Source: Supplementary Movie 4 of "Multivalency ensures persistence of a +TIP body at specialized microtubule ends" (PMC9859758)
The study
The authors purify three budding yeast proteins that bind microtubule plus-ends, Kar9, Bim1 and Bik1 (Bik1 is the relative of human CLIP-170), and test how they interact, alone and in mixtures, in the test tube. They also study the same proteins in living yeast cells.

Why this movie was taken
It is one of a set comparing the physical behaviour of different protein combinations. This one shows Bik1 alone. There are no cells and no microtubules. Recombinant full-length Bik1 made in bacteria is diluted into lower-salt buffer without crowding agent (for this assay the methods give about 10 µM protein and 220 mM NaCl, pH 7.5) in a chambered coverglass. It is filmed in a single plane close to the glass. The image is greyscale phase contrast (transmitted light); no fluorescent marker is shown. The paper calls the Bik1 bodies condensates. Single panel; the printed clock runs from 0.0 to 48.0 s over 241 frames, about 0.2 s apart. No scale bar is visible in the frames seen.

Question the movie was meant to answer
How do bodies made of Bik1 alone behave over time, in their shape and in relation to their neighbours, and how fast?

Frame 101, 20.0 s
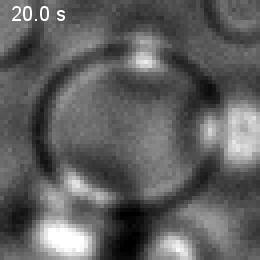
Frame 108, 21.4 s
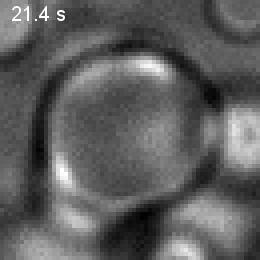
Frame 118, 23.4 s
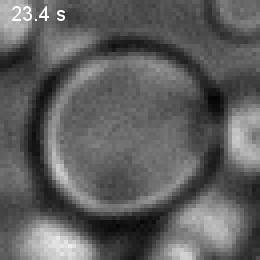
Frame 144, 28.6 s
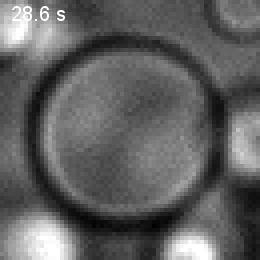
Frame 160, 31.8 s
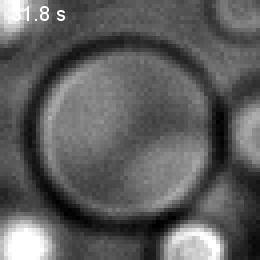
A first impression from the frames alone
The condensate keeps gaining projected area after its last visible fusion. Seen: projected area rises by about a fifth between 20.0 and 31.8 s. About half of this comes with the second fusion. The rest appears between 23.4 and 31.8 s with no visible entry, then growth stops. Rounding alone should not enlarge a closed liquid body, and a stationary in-focus neighbour keeps its radius. Inference: the body spreads on the glass, takes in Bik1 from above or below, or lifts or sinks so that another cross-section is in focus. The first would mean that Bik1 liquid wets the surface, which would also slow rounding by drag.

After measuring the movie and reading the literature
Late droplet growth probably reflects an out-of-focus fusion
In the one fusion that could be measured, a liquid droplet of the yeast protein Bik1 looked about 7% larger in the eight seconds after its last visible merger, probably because it had absorbed a partly out-of-focus drop and was rounding up from a tilted shape, although depth was never imaged.

Two Bik1 droplets fuse at the start of this movie; a third, bright and defocused, is absorbed from the lower left at 20-22 s. The question is why the outline then keeps growing. Only this one droplet could be measured, and depth was never imaged, so the cause remains inference.

The growth is real. Rim area was 23,643 px2 before the second fusion, 26,624 at about 23.8 s and 28,440 at about 31.4 s, levelling off near 28,890. About 12-13% arrives with the fusion and 7% later, against frame noise of about 0.2%. Both rim edges move, so a broader rim is not the cause. A neighbouring rim is steady in these seconds, though not after 38 s.

The same body supplies a control. After the first fusion, whose axis lay in the image, area fell by 9.5% while the volume of a body of revolution stayed constant to 0.6%. It was not spreading during those 11 s.

The reader argued that rounding cannot enlarge a closed liquid body. That holds only if its long axis lies in the image. A droplet elongated out of the plane shows too small an outline and grows to full size as it rounds. Two observations fit. The outline grows across the fusion axis, hardly along it. Once the leftover elongation of the first fusion is subtracted, shape and area settle on the same clock: 5.0-5.7 s and 4.2-5.8 s. At constant volume this needs a hidden axis 5-9% longer than the final radius, which nothing here measures.

Two measurements do not fit. The final size implies about 43% more material, but the partner's dark ring accounts for only 60-70% of that. And the rounding is about twice as fast as the first fusion predicts; fast higher shape modes had nearly vanished by 23.4 s, so they do not explain it. Further unseen droplets could fill the gap, and the uneven rise would allow it.

Spreading on glass is not excluded. Another condensate wets bare glass, and spreading combined with rounding could mimic both supporting observations. But it would have to begin only after the second fusion and then stop.

The paper's figure of this movie ends at 10 s, its fusion times assume a uniaxial droplet, and its FRAP legend notes defocus of Bik1 droplets. The area gain is not mentioned in what I saw. The modest lesson is that a single-plane movie can misread a merger outside the plane; a z-stack would settle it.

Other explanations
1. Extra Bik1 from further unseen droplets above or below during 23-32 s, about 22%. For: volume shortfall; uneven growth; defocused patches inside the outline from 24.6 s. Against: no clear step and no new neck.

2. Spreading on the glass, about 12%. For: condensates can wet bare glass (PMC10586374); spreading plus in-plane rounding can cancel along the long axis, so directional growth and shared timing do not exclude it. Against: no area gain or volume drift in the same body for 11 s before; fixed-angle wetting cannot add 43%, so the angle would have to change only after fusion; growth then levels off.

3. Refocus, lift or sinking, about 7%. For: single plane, no z data; the neighbour shifts after 38 s. Against: both rim edges move together, the neighbour is stable in the window, growth is not isotropic.

4. Tracing or broad-rim artefact, about 3%. Against: the late rise is about 1,800 px2 against about 55 px2 noise.

5. Growth from the dilute phase, about 1%. Against: area is flat before the fusion apart from rounding, and flat after it.

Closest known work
NEAREST: PMC9859758 (source, opened): same droplets, same rounding after fusion, same timescale of seconds; no area or second-fusion analysis. What is left as new is one measured example in which projected area rises rather than falls after fusion.

PMC11782662 (opened at keyword passages): Bik1 alone forms viscous, low-density droplets, imaged with z-stacks on PEG-silane glass; nothing on this area gain in those passages.
PMC10586374 (opened at passages): Laf1-based droplets wet bare glass (about 30 degrees) and spread further beyond 10 min; supports wetting in general, but with another protein and much slower.
PMC8514506 (opened at passages): droplets fall, fuse and settle on a coverslip; fusion depends on shear relaxation; no projected-area gain in those passages.
PMC10044877 (listing only): fusion of DNA droplets.
No paper on late projected-area gain after an oblique fusion appeared in checks or 36.

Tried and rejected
A first rim trace with a strong frame-to-frame prior lagged the shape and was discarded. A free circle fit to the neighbour was unstable and was replaced by a fixed-centre ray measure. Tracing of movies 1 and 3 failed visibly. The idea that faster higher modes explain the quick late rounding was tested and not supported, since n=3 has nearly gone by 23.4 s. The claim that rounding cannot enlarge a closed body was rejected for projected area. Directional growth as a disproof of wetting was rejected as not decisive. The correlation of area deficit with elongation (0.97) was dropped as evidence because any two monotonic decays correlate; the comparison of time constants replaced it.

